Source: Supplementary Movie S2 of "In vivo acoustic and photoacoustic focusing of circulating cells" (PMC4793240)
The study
The authors use acoustic forces, from ultrasound or from laser-generated sound waves, to act on cells in flowing blood and lymph, first in glass capillaries and then in vessels of living mice.

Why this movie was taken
It is one of the in vitro tests with ultrasound. Nude mouse blood is driven through two round glass capillaries (600 µm inner, 1000 µm outer diameter) separated by an adjustable gap of 0.5-1 mm. A wider glass capillary (1.5 mm inner diameter) placed over the gap serves as the external acoustic resonator. The capillaries, resonator and piezoelectric transducer are immersed in water. One capillary leads to a peristaltic pump, the other to a syringe of blood; which side is which in the frames is not stated. Ultrasound: 0.6 MHz, 1.8 W/cm². Single-panel colour optical view with no fluorescent marker; red to dark brown is presumably the blood itself. Printed labels read "Ultrasound off" and "Ultrasound on". No clock or scale bar is seen in the first and last frames; frame interval and flow speed are not given.

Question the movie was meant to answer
How is the blood distributed in and around the gap with ultrasound off and with ultrasound on?

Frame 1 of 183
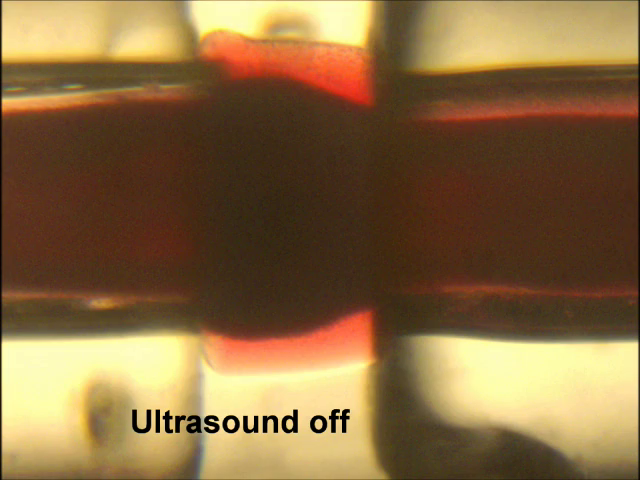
The system is whole mouse blood, a dense suspension of red cells in plasma, pumped from one glass capillary to another across a short unwalled gap. Haemoglobin makes the packed cells opaque, so darkness is a rough guide to how many cells lie in the light path. Within each capillary the wall confines the cells; in the gap only flow, and soon sound, can hold them in a stream. Red cells are denser and less compressible than plasma, so in a standing wave they are generally driven toward pressure nodes. At 0.6 MHz half a wavelength in water is about 1.25 mm, close to the resonator's width, so a node near the axis is plausible. The test is whether that force can focus cells without a wall.

With ultrasound off, the blood is unfocused. The opaque cell mass spreads on leaving the lumen, to about the capillaries' outer width, and narrows toward one capillary mouth. Translucent tinted fluid flanks it, probably diluted blood or plasma carrying some cells or free haemoglobin. A thin, paler layer along parts of the capillary walls suggests fewer cells there, though wall refraction could contribute. One frame cannot show flow or its direction.

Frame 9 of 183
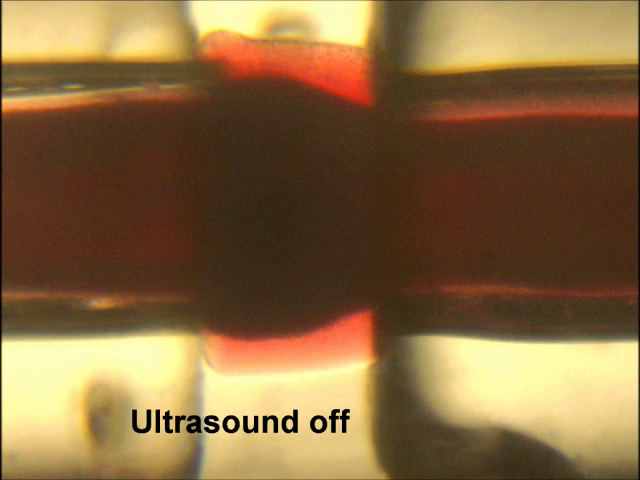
With ultrasound still off, the blood shows no change, but these frames carry no new information about it. The packed red cells keep the same bulge in the gap and the same taper toward one capillary mouth, and even the fine image grain stays the same, so one still is probably being held on screen.

The unchanged outline therefore says nothing about flow, drift or mixing, and is not yet a stable baseline. The smooth border between dense cells and tinted fluid would fit laminar flow, in which neighbouring layers slide past each other with little mixing, but blood that is barely moving could look alike. The earlier wording that cells spread "on leaving the lumen" assumed a flow direction; the frames establish only that the cell mass is wider in the gap.

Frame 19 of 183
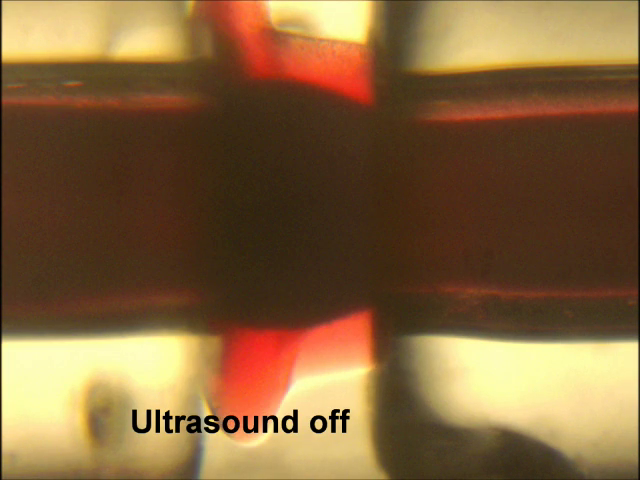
Blood now escapes sideways from the unwalled gap, with the ultrasound still off. The first still gives way to two new ones. In the first of these, red cells fill the capillary opposite the taper almost to its walls and its pale, cell-poor margin nearly disappears; in the second, a thin margin returns. Over the same two steps, tinted fluid pushes out on both sides of the gap near that capillary's mouth, then lengthens into tongues that shift slightly away from it. The other capillary barely changes, and the opaque core does not widen.

More blood is reaching the gap than leaves it through the capillaries, so pressure drives the outer, more dilute blood into the surrounding water, much as a cut vessel leaks. Two routes could cause this: blood may surge in from the refilled capillary, or it may arrive from the tapered side and back up when uptake falters. The pump is a plausible source of either, and two stills cannot decide between them.

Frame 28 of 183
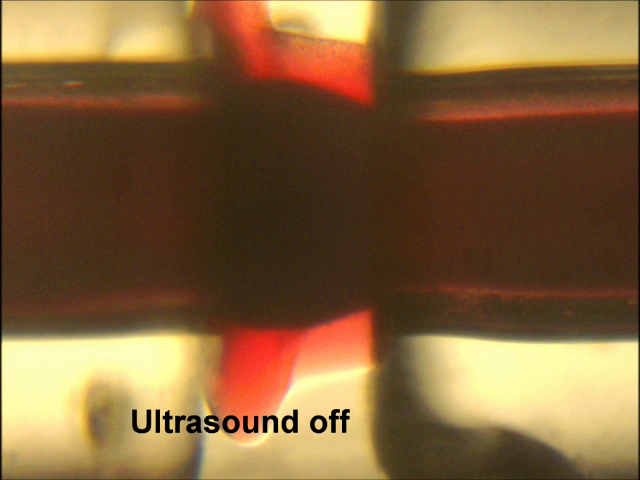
With the ultrasound still off, the blood did not visibly change after the leak. The opaque red-cell core keeps its bulge and taper, the pale margins inside both capillaries hold their width, and the escaped tongues on either side of the gap neither lengthen, retract nor fade.

The same still is probably being held, since even its grain is unchanged. The frames therefore cannot show that the leak has paused, that inflow and outflow balance, or that the blood is nearly still. They fix only one moment in the leak: dilute blood lies outside the stream with a crisp edge, so the spill has mixed little with the surrounding water so far.

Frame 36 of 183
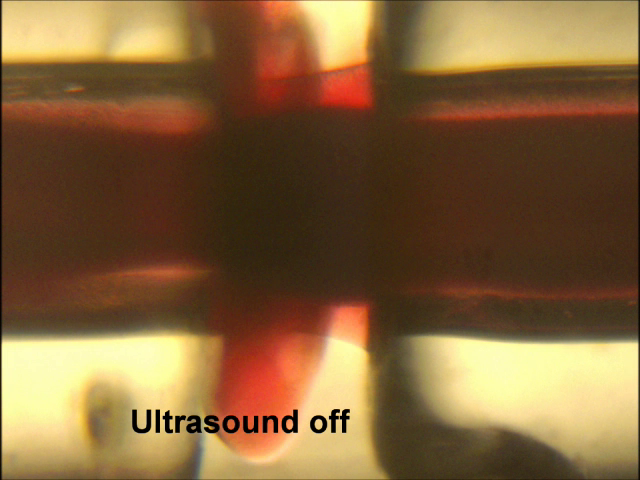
The leak grows further and then the red-cell core narrows, with the ultrasound still off. In one new still, cells again fill the capillary opposite the taper almost to its walls, while the tongues beside the gap widen, darken and, on the side where the tip is visible, lengthen. In the next, the bulge in the gap has shrunk by about 15%, to roughly lumen width, and the visible tongue tip has pulled back. Pale, cell-poor layers appear inside the same capillary, thickest at its mouth and thinning farther in, so the cell column at that mouth fills only about two thirds of its former width. The dilute fluid beside the tapered mouth also draws in toward the core.

This pattern suggests that the capillary is taking in dilute fluid around the core, which squeezes the cells inward as a sheath flow would. Blood probably enters from the tapered side: it backs up and leaks when uptake falters, then narrows when suction returns. A brief reversal from pump pulsation remains possible. The steps look abrupt because only occasional stills are shown, so their true speed is unknown. Either way, narrowing alone cannot prove acoustic focusing.

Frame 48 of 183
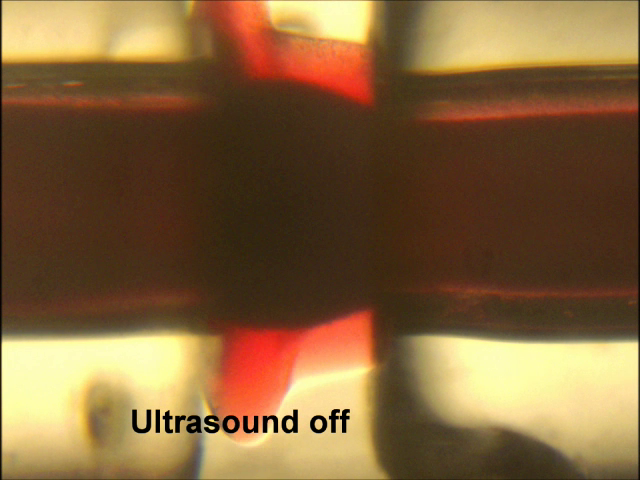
The red-cell core appears to bulge again with no sound applied, but this is almost certainly replayed footage and not a re-expansion. The broad core, the refilled capillary opposite the taper and the short tongues return in one step to the image seen when the leak began. The next step restores the following image, with a thin cell-poor layer along that capillary and longer tongues. Both match the earlier stills in outline and in fine grain, which flowing blood would not reproduce.

The sequence therefore gives no evidence that the narrowing was reversible, that cells backed up again or that the flow pulses. It also explains why the tongues seem to shorten as the core widens, which would be hard to produce by flow. What remains is one observed sequence without sound: the leak lengthened while the core stayed broad, and then the core narrowed.

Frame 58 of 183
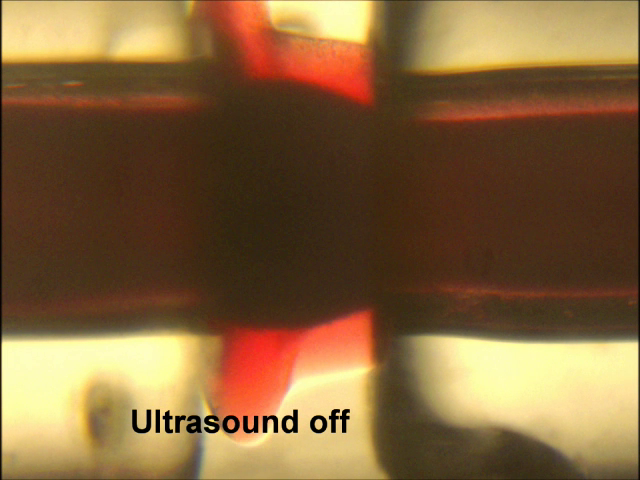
With the ultrasound still off, the blood did not visibly change, and nothing new is seen: the image is still the replay of the early leak. The red-cell core keeps its bulge across the gap and its taper into one capillary mouth, and the escaped tongues neither lengthen, retract nor fade.

This form is one moment from early in the leak, not a state to which the blood returns after each disturbance. It still serves as a picture of blood without sound: with no wall, the cells in the gap spread beyond the lumen, and dilute blood lies outside the stream. The held still cannot show whether flow has stopped. A convincing acoustic effect would have to narrow the core and clear the tongues beyond the narrowing already seen without sound.

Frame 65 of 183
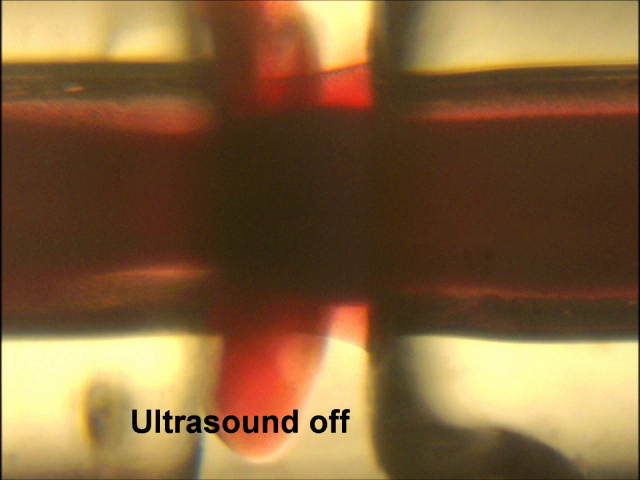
The leak-then-narrow sequence appears again with the ultrasound still off, but as replayed stills and not as a second flow cycle. The image with the filled capillary and the broad, dark tongues returns, followed by the image in which the core shrinks to roughly lumen width and cell-poor layers line that capillary. Both agree with the earlier pair down to fine detail in the spilled fluid.

The repeat therefore adds no support for pulsatile pumping. The single sequence still fits renewed uptake after a leak. As the core narrows, the outer edge of the paler fluid beside the tapered mouth moves in toward the core on both sides, as expected if suction draws dilute fluid in as a sheath around the cells. The tongues stay dark and broad, so little of the spill has been recovered by then.

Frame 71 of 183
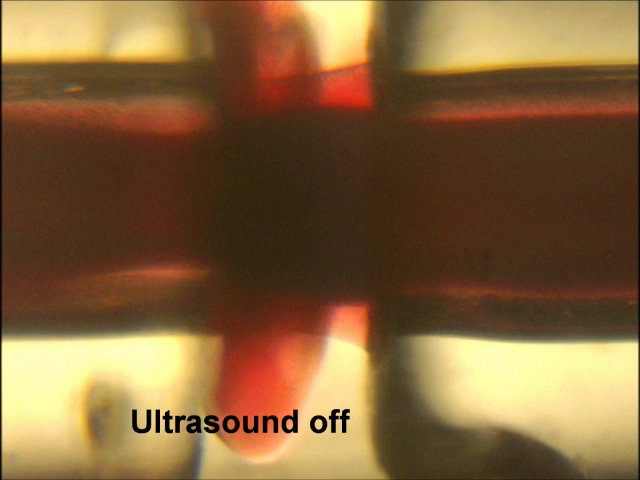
With the ultrasound still off, the blood did not visibly change. The red-cell core stays at about lumen width in the gap, the cell-poor layers in the capillary opposite the taper stay thickest at its mouth, and the escaped tongues remain broad and dark.

This is the replayed still of the narrowed core, held on screen, so it does not show how long flow can keep the core narrow. Counting frames cannot test acoustic focusing here. The wedge shape of the cell-poor layers probably means that dilute fluid had only recently entered that mouth and had not penetrated far, which fits uptake into this capillary, though local mixing with cells deeper in could also thin them.

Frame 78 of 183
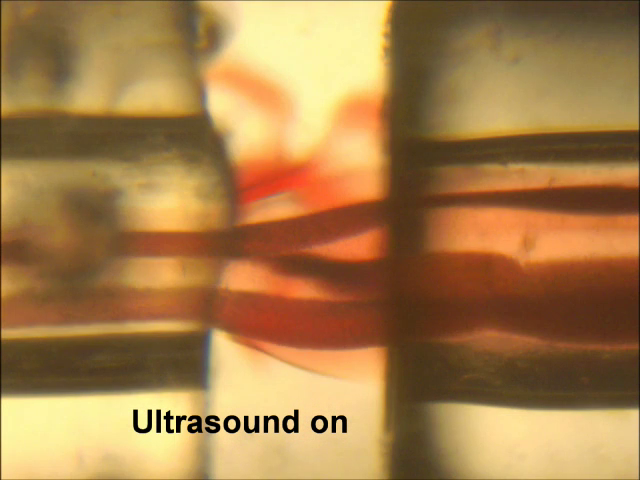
With ultrasound on, the red cells cross the gap as separate dense strands with paler fluid between them, no longer as one opaque mass. The broad leaked tongues are gone, leaving wisps on one side and a faint tint on the other. A cut hides the onset: the capillaries sit differently and the whole scene changes between neighbouring frames. Acoustic force gathering cells away from plasma is plausible, but a different flow state or blood content could contribute.

In the last frame without sound, the cells in the capillary opposite the taper had already narrowed to a smooth column a little under half the lumen wide, with cell-poor fluid on both sides, and the spill had retreated. Marked narrowing inside the receiving capillary therefore does not need sound. The strands are a different pattern, and lie much closer together than the 1.25 mm half-wavelength, so my single axial node does not explain them; complex resonator modes or streaming might.

In the next still, the rounded lobe in the formerly tapered capillary recedes by about a quarter of a millimetre toward the gap, while cells thicken behind it. This supports flow into the gap from that side, although regrouping is possible.

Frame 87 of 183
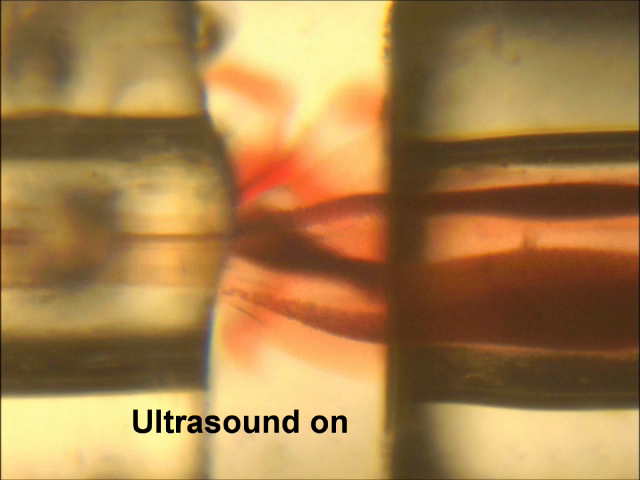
With ultrasound on, the red cells become unevenly distributed along the flow: fewer enter the capillary opposite the old taper, while dense blood builds up in the other capillary and in the gap. First the central strand in the receiving capillary thins sharply. The strand nearest the lower wall loses cells at its far end but stays thick at that capillary's mouth. Later it vanishes from that capillary, while a thinner, grainy strand extends from the other side. A tail leaving ahead of a new front would explain this order and supports flow from the formerly tapered capillary, though the held images hide the motion.

Meanwhile, the other strands merge into a dense knot at the receiving mouth, with only a thread of cells beyond it. Acoustic retention or clumping is possible, and the graininess hints at aggregates, but pump pulsation or uneven supply could do the same. The cells have not formed one stable stream, and a faint new plume beside the mouth suggests that leakage continues despite the sound.

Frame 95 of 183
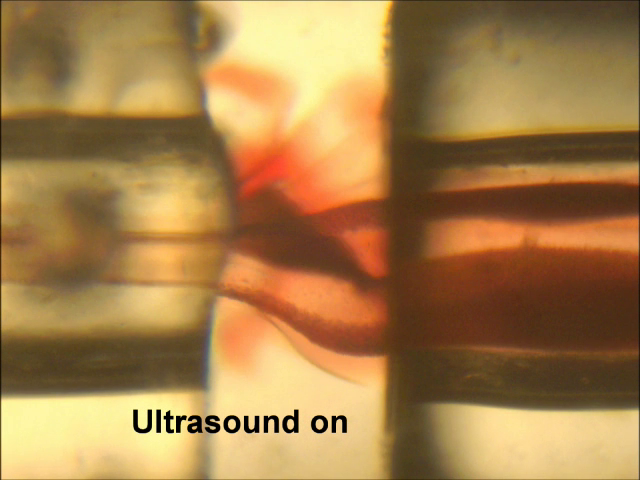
The red cells keep packing into the gap with ultrasound on, while only thin threads of them enter the receiving capillary. After a hold, the next still shows the dense knot enlarged toward the leaking side of the receiving mouth, and the pale pocket between its two feeding strands has shrunk. The central strand pinches to a narrow neck at the opposite mouth, although a broad cell mass remains inside that capillary. A bolus moving into the gap faster than it leaves would explain this. Acoustic trapping or clumping could hold the cells back, but pulsatile supply could produce the same pile-up.

The strand nearest the lower wall darkens, bows outward and reconnects to the receiving capillary as a fine thread, so its earlier disappearance there was temporary. The fine boundary outside it, already faintly visible earlier, bows outward too, so it probably marks the edge of the spilled fluid. The persistent plumes show that the gap is still not sealed. The cells are being concentrated into strands and a knot, but not into one axial stream.

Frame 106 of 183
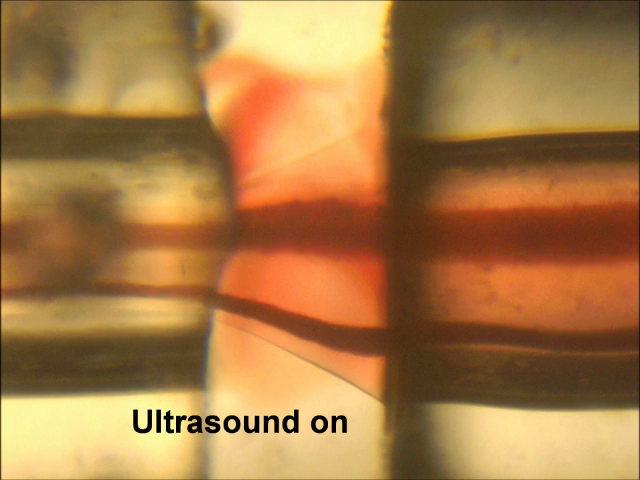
The red cells now run mainly as one dense central stream across the gap, the closest approach yet to acoustic focusing. The change came in two stages. First the knot at the receiving mouth shrank stepwise and nearly disappeared while the central strand beyond it thickened, so the held-up cells probably drained into that capillary. Then, between neighbouring frames, the broad mass in the supply capillary gave way to a central column about a third of the lumen wide, with tinted fluid on either side. The earlier statement that cells were not forming an axial stream now needs qualifying, and any trapping in the knot was temporary.

The second stage was probably not witnessed. The streams and the spilled fluid on both sides all rearrange at once, by about twice as much as in any earlier step with sound on, so time was probably skipped here although the capillaries did not move. A pressure node near the axis could hold this column, but a thinner blood supply or a pump pulse during the missing time could also produce it.

A second, thin strand still runs near the lower wall, so focusing is incomplete; settling or another node might explain it. Tinted fluid also spreads more widely through the gap, so dilute blood remains outside the stream and leakage has not stopped.

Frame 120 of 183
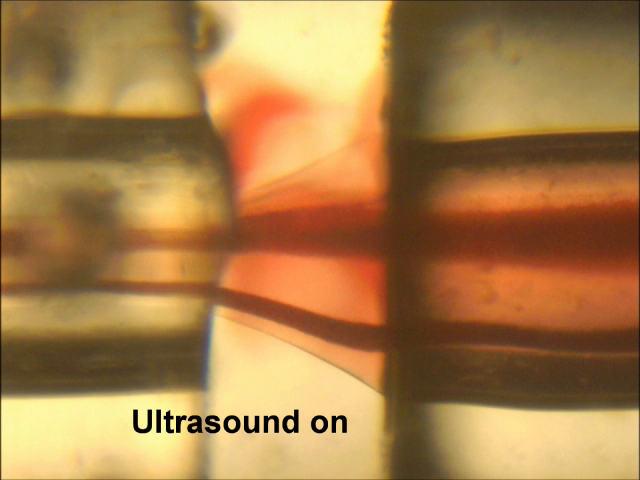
The gap is now drawing in or clearing its dilute blood, while the red cells keep crossing as a central stream plus the thin strand near the lower wall. Tinted fluid outside the fine boundary below that strand fades stepwise until almost none is left, and the plume on the opposite side shrinks but keeps a dense patch. So leakage is subsiding, at least for now.

In the gap, the central stream loses its bumpy outer edge and becomes a smooth wedge tapering toward the receiving mouth, where the cell column beyond looks thinner and paler. Converging flow into that capillary, with dilute fluid sheathing the cells, would explain both the taper and the clearing; acoustic force may help, but similar suction-like narrowing occurred without sound.

In the supply capillary the column widens somewhat, so focusing is not tightening there, probably because more cells are arriving. The second strand persists, which suggests a stable off-axis path but cannot separate a second node from settled cells.

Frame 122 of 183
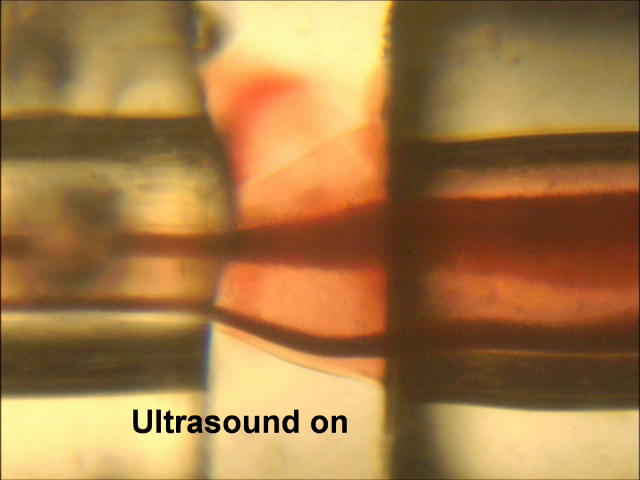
More red cells are now arriving and crossing the gap, so the central stream is becoming denser rather than more tightly focused. After a brief hold, the column in the supply capillary widens abruptly to roughly half the lumen, and its continuation in the receiving capillary darkens, which suggests that the extra cells are passing through rather than piling up. The stream still converges smoothly into that mouth.

The second strand thins in the gap and shifts outward, by about a tenth of the lumen within the receiving capillary, to lie against the lower wall. My earlier description of it as a stable path was too strong. This movement weakens the idea of a fixed second node; a larger inner flow pushing it aside is more likely, though settling or a changed sound field remains possible.

The tinted rim outside that strand narrows and the opposite plume fades slightly, so leakage is probably still subsiding. A pump pulse could explain the whole change without acoustic force.

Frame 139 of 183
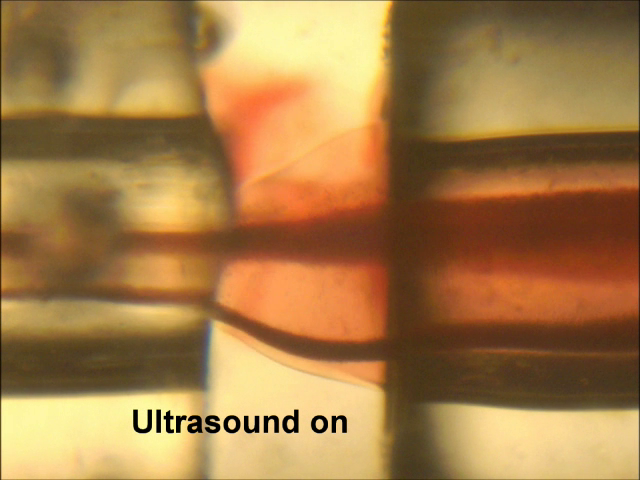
The surge of red cells persists in the supply capillary, while the streams in the gap shift only slightly. In the first new still, two changes come together: inside the receiving capillary the second strand moves inward by about a twentieth of the lumen, undoing roughly half of its earlier outward step, and the central stream in the gap narrows by about a tenth. Pale fluid widens between the strand and the lower wall.

Because both appear in the same still, their order cannot show which drives which. A slightly smaller central flow may leave room for more outside fluid along the wall, lifting the strand inward; a changed sound field could also move it. Later the strand bows outward and thickens a little in the gap, while its place inside the receiving capillary holds. Such local, opposite shifts fit flow-set layering better than a fixed node.

A grainy, cell-bearing fringe spreads above the central stream, suggesting that some cells leave its edge. The opposite plume persists, so neither focusing nor clearing is complete.

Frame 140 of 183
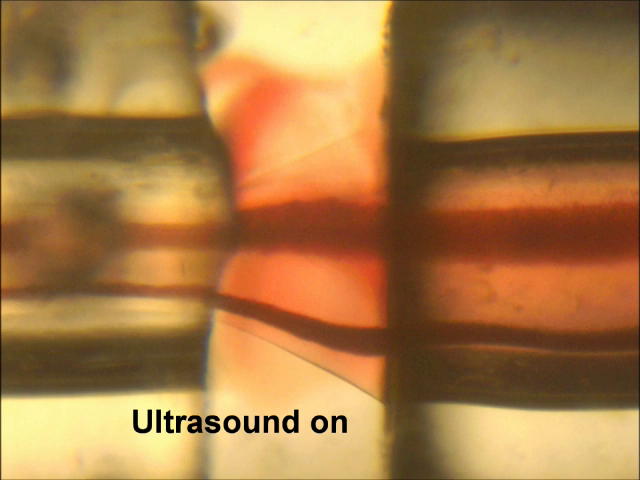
The red cells seem to return in a single step to the form seen when the central stream first appeared under ultrasound, but this is replayed footage. The narrow supply column, the bumpy outer edge of the stream in the gap, the enlarged opposite plume and the tint outside the fine boundary all match that earlier image, including its fine cell texture. Flowing blood would not restore such detail.

No renewed leak, weakened uptake or tightening of the column can therefore be inferred here. The clearing and the surge seen since the central stream appeared have not been undone. The match also indicates that the central stream began a separate clip, which strengthens the view that its sudden appearance followed skipped time.

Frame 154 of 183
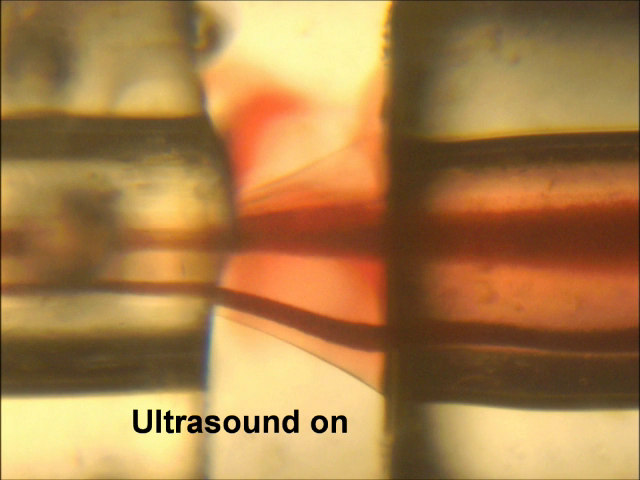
The gap again appears to draw in or clear its dilute blood, but these are the same images as before, replayed in the same order. The tint outside the fine boundary fades first; then the central stream loses its bumpy edge and tapers into the receiving mouth, while the opposite plume shrinks to a dense patch. Each step matches its earlier counterpart down to the cell texture.

The repeat is therefore not evidence for a pump cycle, a second clearing or lasting focus. It allows only a second look at one event, in which clearing outside the stream comes before the smooth taper. Uptake pulling surrounding fluid around the cells as a sheath remains a reasonable explanation. The column in the supply capillary widens somewhat away from the gap during it, so cells are not being focused more tightly there.

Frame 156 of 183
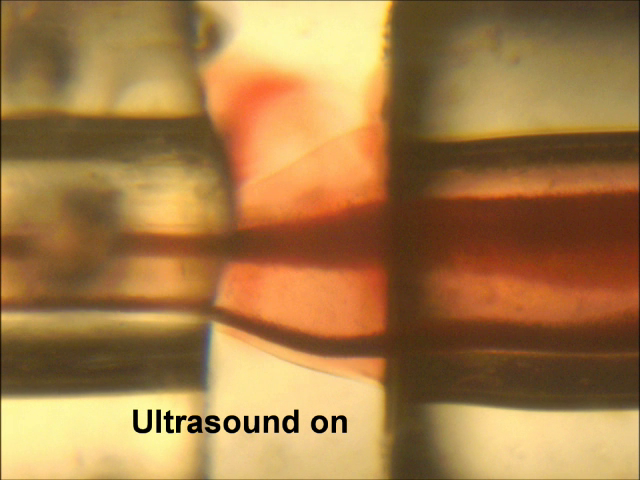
The surge of red cells across the gap is shown a second time, not repeated by the blood. The supply column widens from about a third to nearly half of the lumen, its continuation in the receiving capillary darkens, and the second strand moves outward by about a tenth of that lumen, exactly as in the earlier surge. The images agree in cell texture, and the first appearance of the stream, its clearing and this surge all recur at the same spacing of 34 frames.

This surge adds no independent evidence and gives no period for the flow. The one event it shows still argues against a fixed acoustic node as the only cause: the second strand shifts when the supply flow widens, as expected if a larger inner stream takes up more of the receiving lumen and admits less outside fluid.

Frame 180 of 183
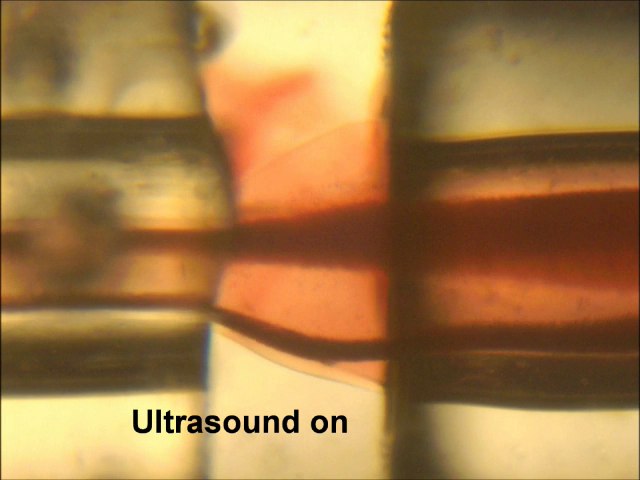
The system keeps its two-strand layout, and only the last part of this stretch is new. The images first replay the strand's small inward step and the grainy fringe spreading above the central stream. Two fresh stills then follow instead of a return to the narrow column.

In the first, the central stream widens in the gap by about a fifth and its continuation in the receiving capillary broadens, while the second strand there moves outward toward the lower wall; in the second, the strand comes part of the way back inward. More cells are probably crossing, with the larger inner stream again displacing the strand. The supply column stays near half the lumen, so the cells are not being focused more tightly.

The fringe roughens the stream's edge, then is largely gone. The opposite plume pales in its dense part and stretches toward the supply capillary, so dilution or spreading accounts for the change as well as uptake would; the spill is not clearly reduced. With ultrasound on, the cells remain more confined than before, but not in one stream; altered flow could also contribute.

